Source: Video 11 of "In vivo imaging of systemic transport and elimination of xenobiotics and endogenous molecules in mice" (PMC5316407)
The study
The authors use two-photon microscopy in living, anaesthetised mice to follow fluorescent compounds in intact liver, kidney and small intestine, and to measure how their signal changes over time in different tissue compartments.

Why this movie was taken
It is the intestinal recording for CLF (cholyl-lysyl-fluorescein, a fluorescent bile salt), given by tail vein injection (2.5 mg/kg). The mouse is an mT/mG reporter: all cells carry membrane-targeted tomato (red). Green is CLF. Blue is not explained for this movie; it is probably the nuclear dye Hoechst. The uncut intestine was kept in an atropine bath to reduce peristalsis. The paper says its intestinal images lie at the level of the crypts, with blood vessels, capillaries and lymph vessels (lacteals) nearby. Single panel; printed clock 0.00 to 4.87 min, about 2 s per frame (calculated). Exact injection time on this clock is not stated. Scale bar 50 µm.

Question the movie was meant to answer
Where in the intestinal tissue does the green signal appear after injection, if at all, and how does it change over time?

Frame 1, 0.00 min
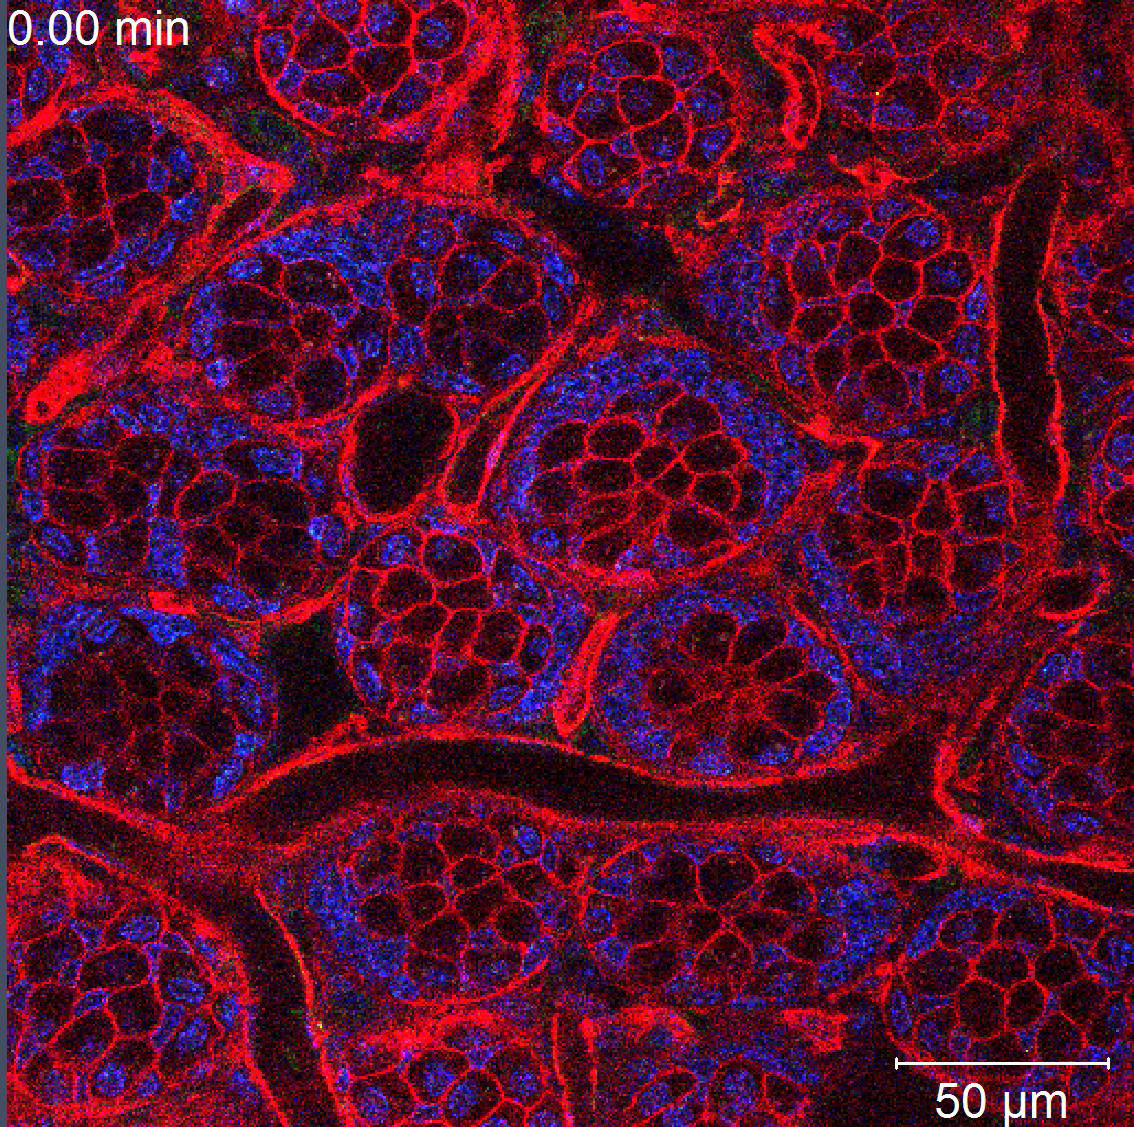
The intestinal mucosa is seen here at crypt level, before CLF has visibly arrived. Each crypt is a tube of epithelium cut across. Membrane tomato outlines its cells as a rosette, with nuclei (probably Hoechst-stained) pushed to the basal rim and dark, rounded cell interiors facing the centre, probably stored secretory material such as mucin or granules. Between crypts, the lamina propria carries vessels whose tomato-rich walls enclose dark lumens, including a long branching one. Some dark spaces with fainter walls could be lymph vessels or tissue clefts; structure alone does not settle this.

Natural bile salts circulate between liver and gut: hepatocytes secrete them into bile, ileal enterocytes reabsorb them, mainly on villi, and portal blood returns them. CLF copies only part of this loop, because it is carried by OATPs and MRP2 but not by the main hepatic and ileal bile-salt importers, NTCP and ASBT (PMC11579514). Tail-vein CLF should first reach this tissue from the blood side. The experiment asks whether it stays in vessels, leaks into the interstitium, drains into lymph, or enters crypt cells and the crypt lumen, and how fast it clears.

At this moment the vessel lumens and crypt cells show no clear CLF. Weak signal over nuclei and in the stroma is probably spillover from the nuclear dye, autofluorescence or noise, so this frame serves as a baseline.

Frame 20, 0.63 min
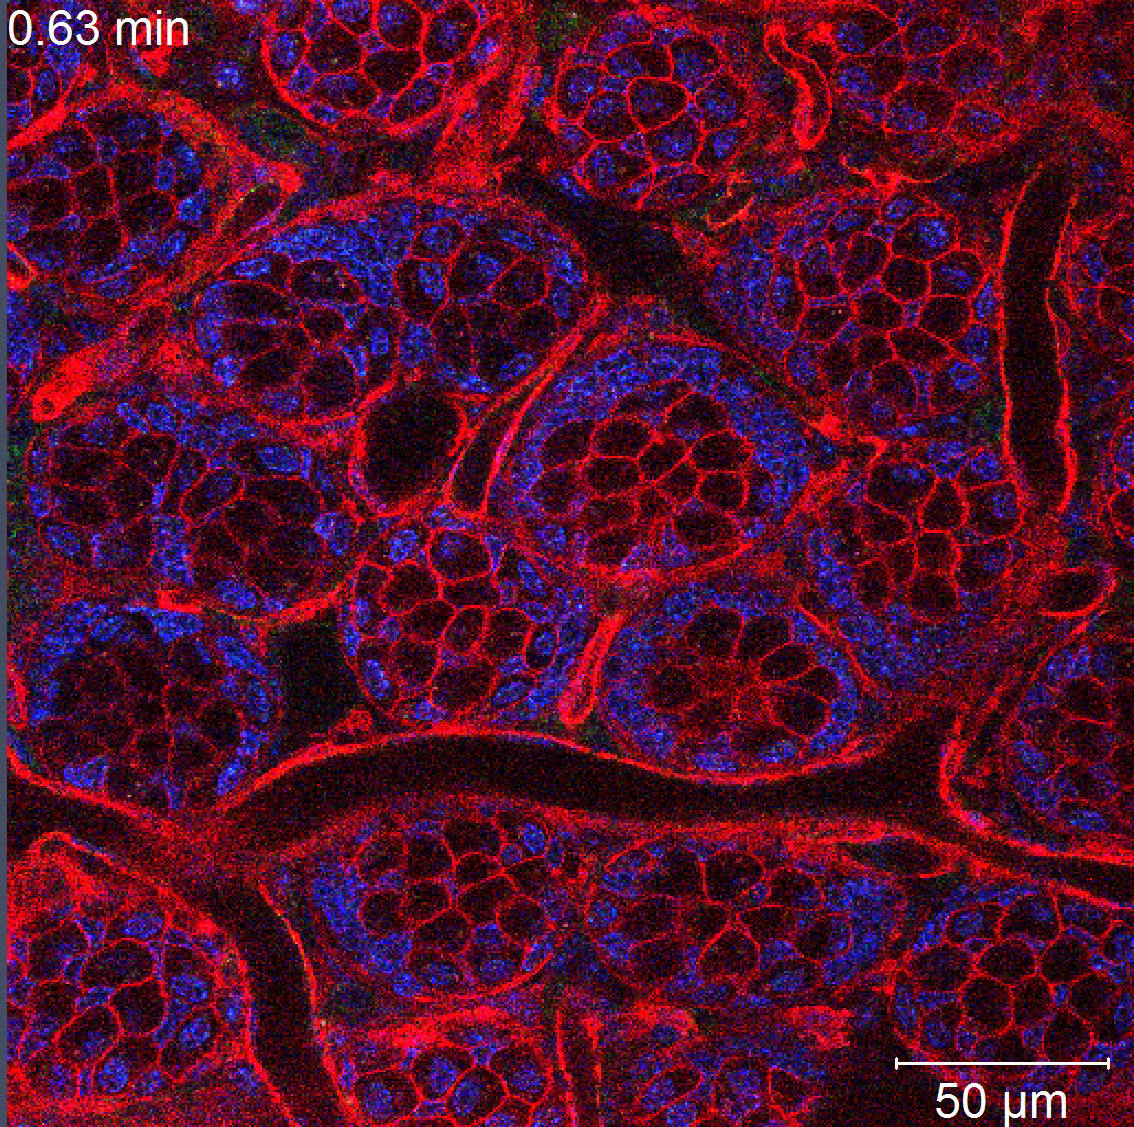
CLF has still not visibly reached the mucosa. The vessel lumens between the crypts stay as dark as at the start, and neither the crypt epithelium nor the lamina propria gains signal. Because a tail-vein bolus in a mouse normally reaches the gut within seconds, the dye has probably not been injected yet or has only just been given, rather than being held back by the vessel walls. Blood may well be flowing, but unlabelled plasma and blood cells are both dark here, so flow cannot be judged.

The faint patches in the stroma neither brighten nor spread, which strengthens the case that they are autofluorescence or background rather than early leakage. Crypts and vessels drift together by only about 1.5 µm, and some crypt cells are cut at a slightly different level. This is probably slow tissue settling with some breathing or residual muscle movement under atropine, not the cells changing shape. The baseline therefore holds.

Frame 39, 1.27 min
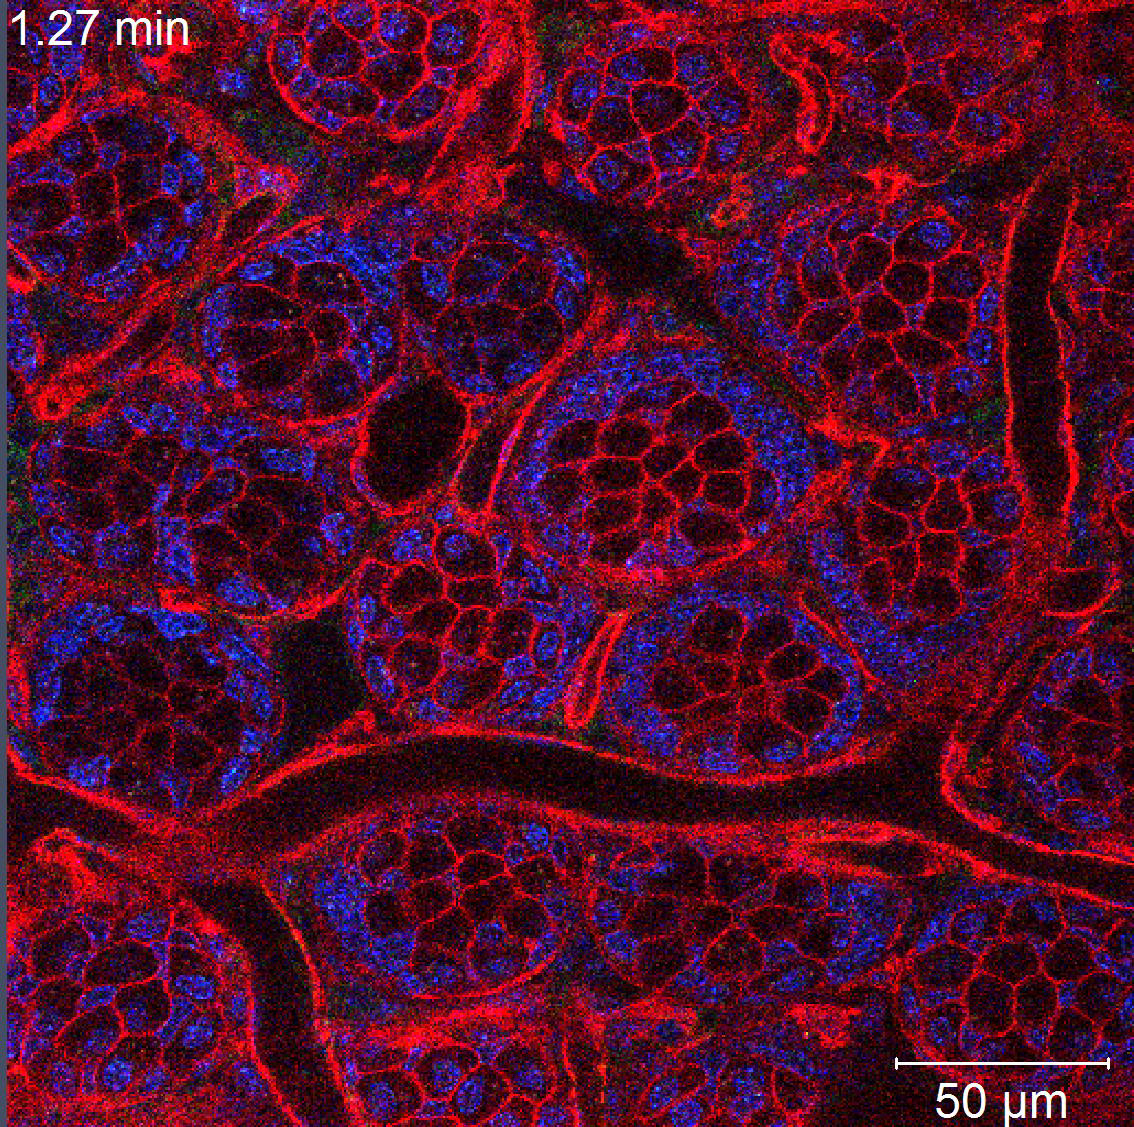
CLF is still absent from the mucosa at 1.27 min. The large branching vessel and the smaller capillaries remain dark inside, and no signal rises in the lamina propria, the crypt cells or the crypt centres. Liver uptake alone is unlikely to explain this, because a bolus should brighten the plasma on its first pass before hepatocytes can clear it. The simplest reading is still that the injection has not yet reached the circulation, so these frames say nothing yet about vessel permeability or epithelial uptake.

The tissue itself stays steady. The vessels keep their calibre, with no sign of constriction or dilation, and the crypts keep their rosette arrangement. One thin capillary beside a crypt alternates between a solid tomato-rich strip and a tube with an open lumen. Because it switches back and forth, it is probably moving through the optical plane with breathing or residual gut motion, rather than opening to flow. The weak stromal patches still look like background.

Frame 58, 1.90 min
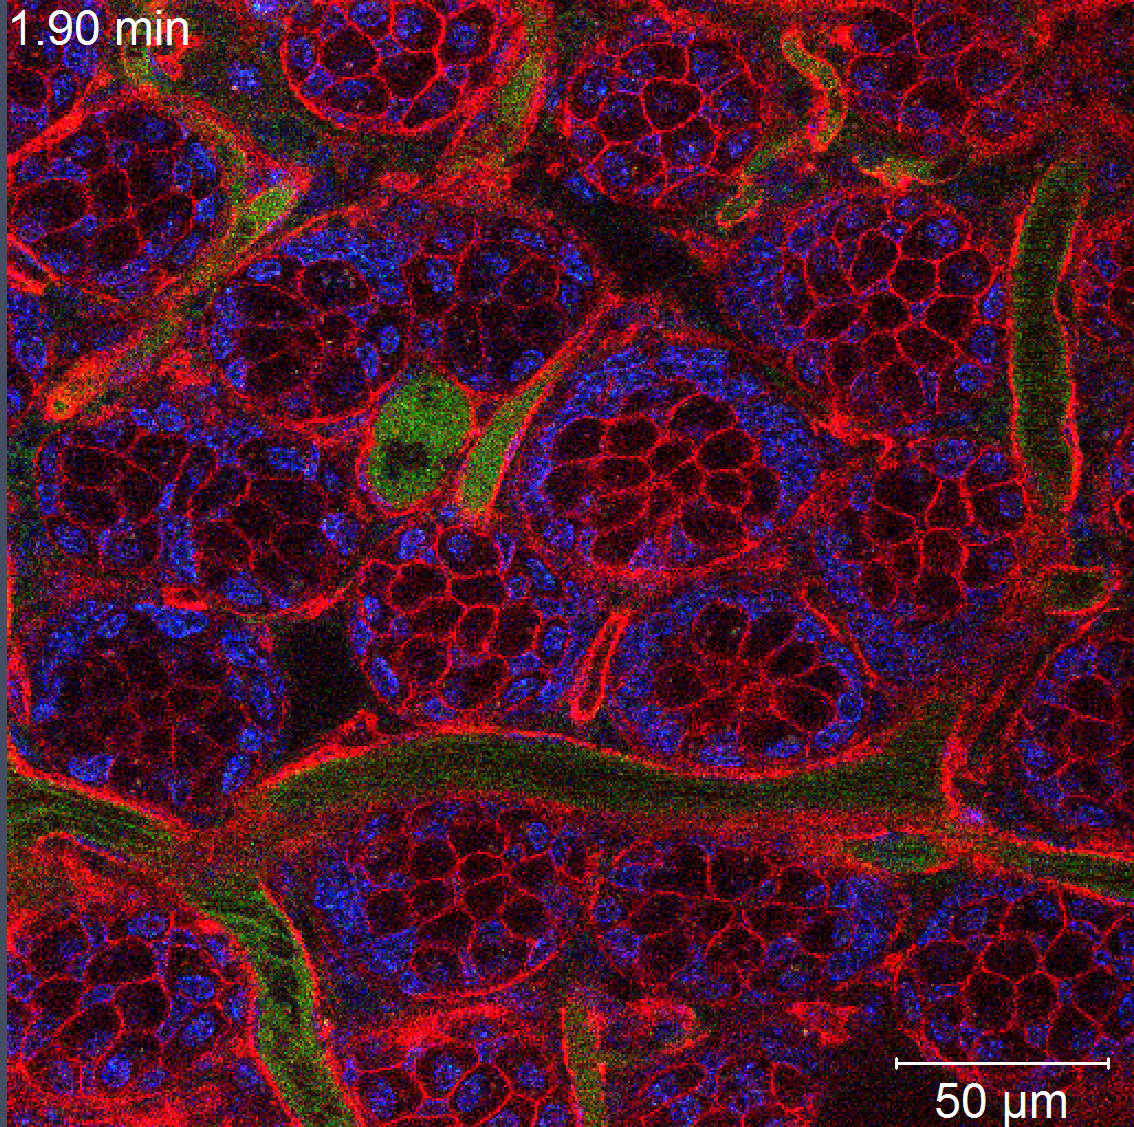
CLF has now entered the mucosa with the blood, confirming that the earlier darkness was pre-arrival baseline. It labels the large branching vessel at 1.33 min and the long vessel at the tissue's edge by 1.37 min. A small forked vessel between crypts follows at 1.40 min. The round vessel between crypts begins to label at 1.43 min and is bright at 1.47 min, several seconds behind the branching vessel, and the narrow tube beside it peaks last, near 1.7 min. This order suggests arteriole-like feeders upstream and a venule downstream, although flow direction is not resolved.

The feeders lose nearly half of their peak by 1.47 min, then fade more slowly, while the round vessel and especially its narrow neighbour remain brighter at 1.90 min. A passing bolus that mixes into the circulation, plus hepatic uptake, would explain this. The round vessel shows dark spots in mid-stream from 1.47 min, soon merging into a ragged core. These are probably red cells, because incoming blood was then rich in CLF.

Some CLF is already leaving the vessels: the lamina propria around them gains weak signal, strongest close to the vessels and weaker farther away. Out-of-focus plasma may add to it nearest the walls, but this signal climbs while plasma fades. Two dark interstitial spaces are only starting to brighten, and one thin tube between crypts holds very little CLF, so blood may reach it slowly. Crypt cells and crypt centres gain none that is clear.

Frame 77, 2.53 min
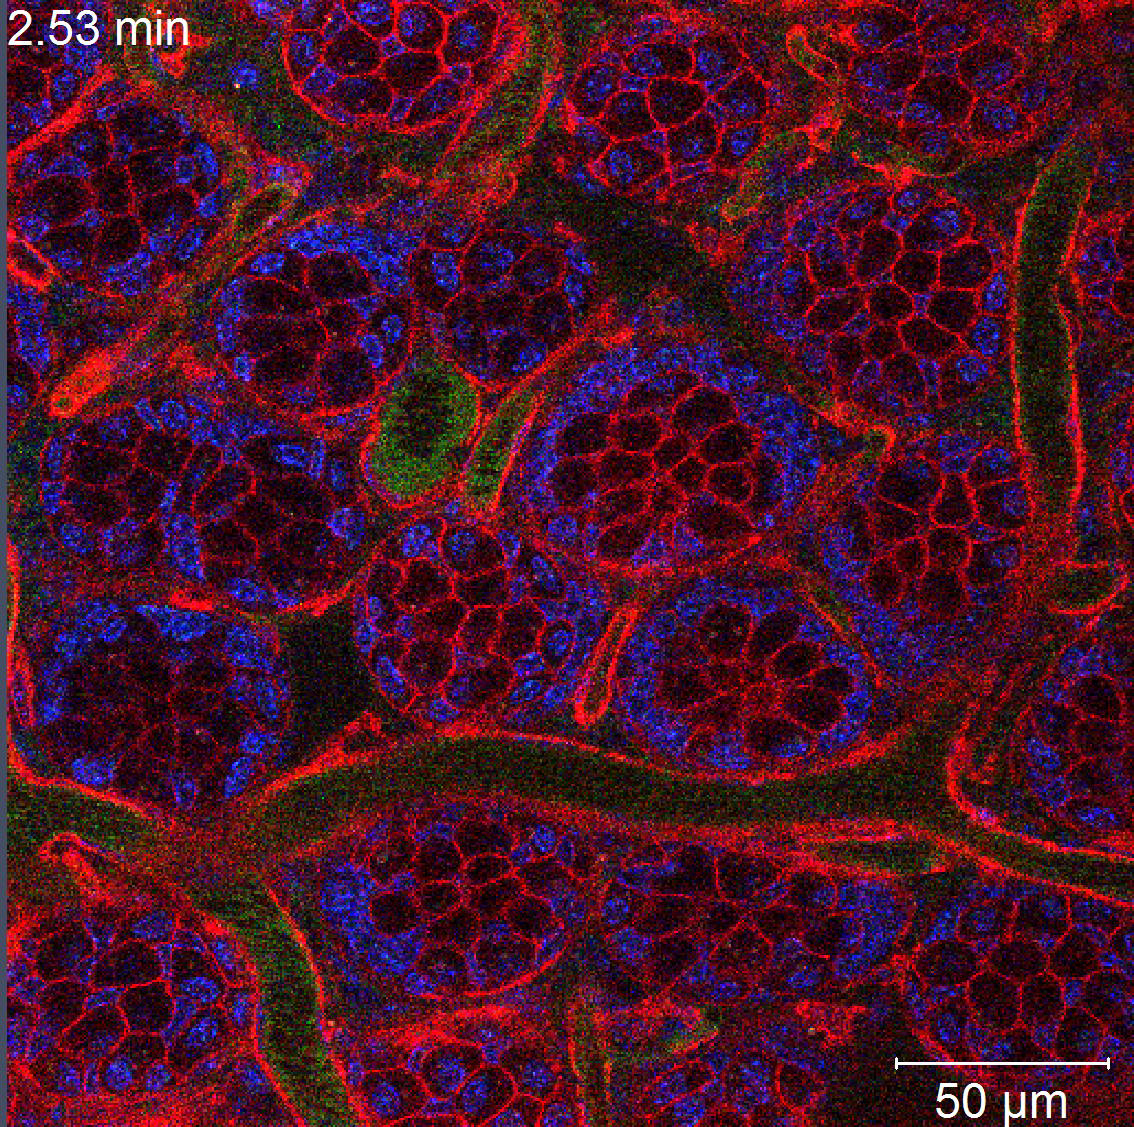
CLF is now draining from the mucosal blood and collecting in the tissue between the crypts. Plasma signal in the large branching vessel falls with a half-time of about 1 min as the bolus mixes through the body and, probably, hepatocytes extract it. The round vessel fades more slowly, consistent with a downstream venule, while the narrow tube beside it falls quickly to a similar level. The round vessel keeps its ragged dark core within a brighter rim, and the small forked vessel develops a similar pattern by 2.20 min. Red cells travelling in mid-stream with plasma along the wall would produce this. Fine striping in the narrow tube fits cells passing during the scan.

The two dark interstitial spaces now brighten clearly. The one farther from the large vessel has reached about half of that vessel's signal, and the one beside it over a quarter. The lamina propria also gains signal, reaching areas more than 10 µm from any labelled vessel. CLF therefore probably crosses capillary walls into tissue fluid and perhaps lymph. A focus shift alone would not explain it, because the space beside the large vessel keeps a steady outline and wall signal.

The thin tube between crypts also fills gradually, so plasma probably reaches it slowly, although its lumen is now cut more openly. Crypt cells and crypt centres still gain no clear CLF.

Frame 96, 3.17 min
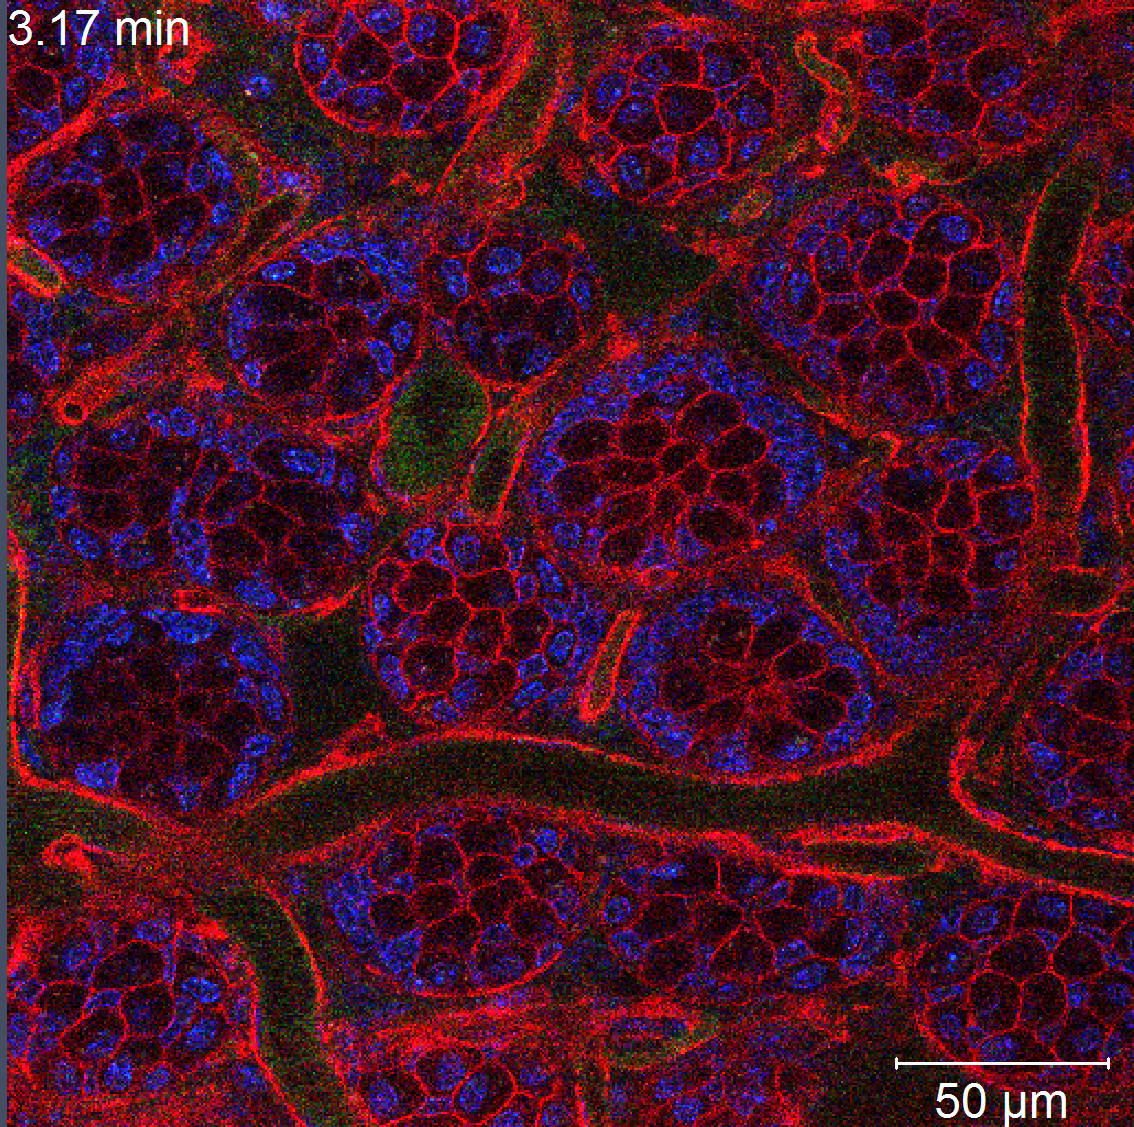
CLF has now spread so far into the tissue that one interstitial space equals the blood feeding it. The large branching vessel and the long edge vessel keep losing about half of their signal each minute and are only faintly labelled by 3.17 min. The round, probably venular vessel has dimmed but still leads them. Its dark core changes shape and contrast from moment to moment rather than steadily disappearing, which favours a shifting stream of red cells. Mixing, continued hepatic uptake and loss into tissue could all drive the decline in plasma.

The interstitial space farther from the large vessel now matches that vessel's signal, and the one beside it has reached about two thirds. Both rises are many times the noise. The farther space has also widened in the optical section, so a focus shift may contribute there, but the nearer one has changed little in shape. The lamina propria brightens too, with little difference left between tissue near vessels and tissue farther away, as expected if CLF spreads through tissue fluid. In the same study's dextran recording, a similar space between crypts also fills after the vessels, which fits an extravascular or lymphatic compartment.

Crypt cells and crypt centres still show no clear CLF, giving no sign of epithelial uptake or secretion here.

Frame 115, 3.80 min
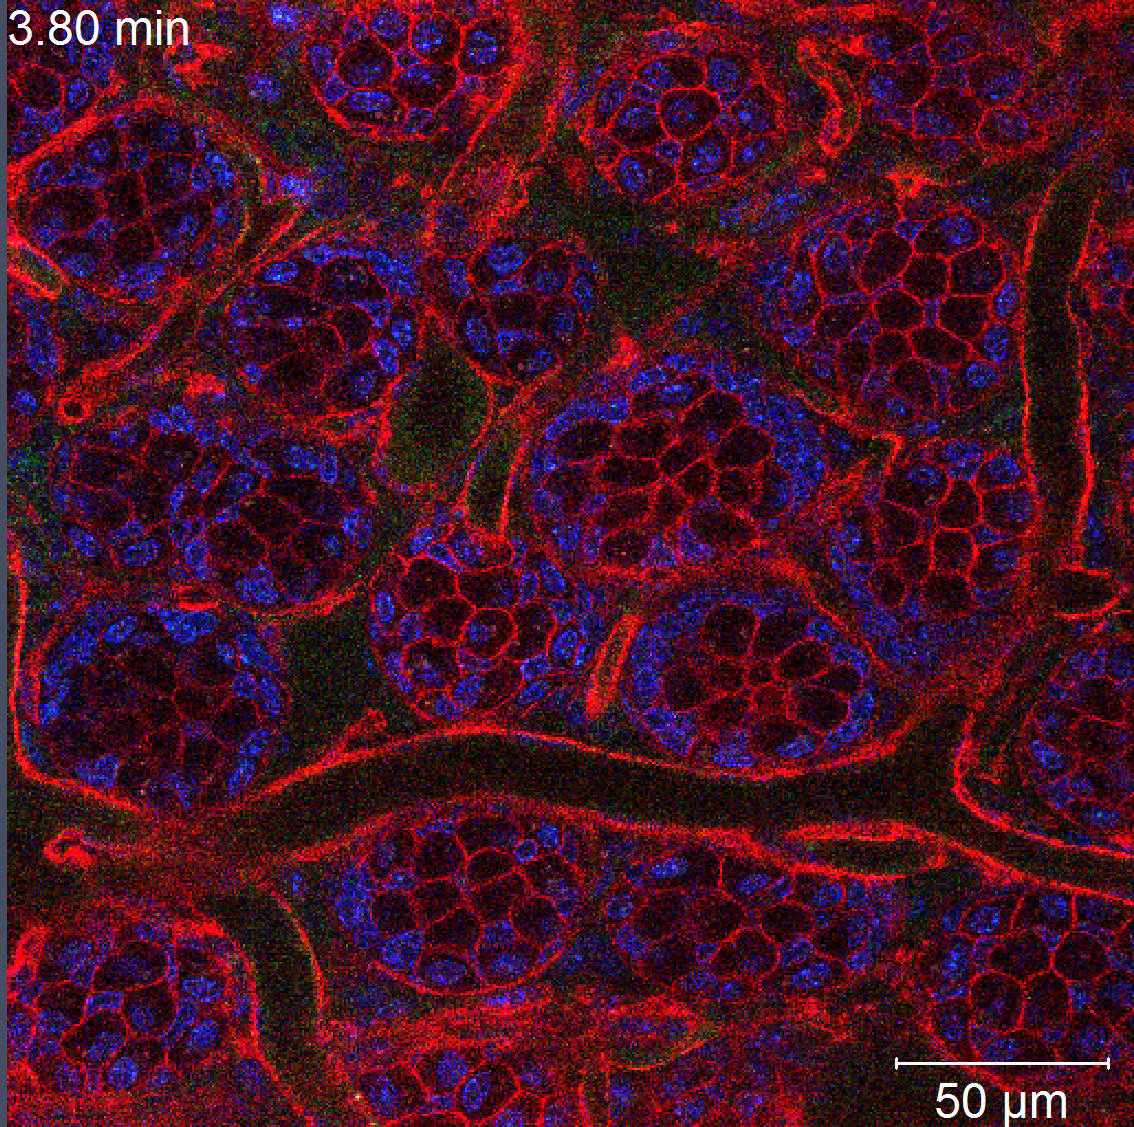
The balance has reversed in the mucosa: tissue spaces now hold more CLF signal than the large vessels that delivered it. The large branching vessel and the long edge vessel have fallen to about a tenth of their peak, with little change in calibre, so the loss reflects falling plasma CLF rather than reduced filling. The round, probably venular vessel still holds the most CLF but dims further, mainly keeping it along one side of its wall. Its ragged core persists, again consistent with red cells in mid-stream.

Both interstitial spaces carry nearly twice the signal of the large vessel. The farther one has levelled off, while the one beside the large vessel is still brightening although plasma is fading. This fits CLF moving on through tissue fluid, or draining into a lymph vessel, and clearing more slowly than plasma. Their identity remains open, because their walls alone do not distinguish a lymph vessel from a cleft. The thin tube between crypts also stays labelled.

Crypt cells and crypt centres still gain no clear CLF. More nuclei appear within some rosettes, probably because the optical plane has shifted slightly along the crypts.

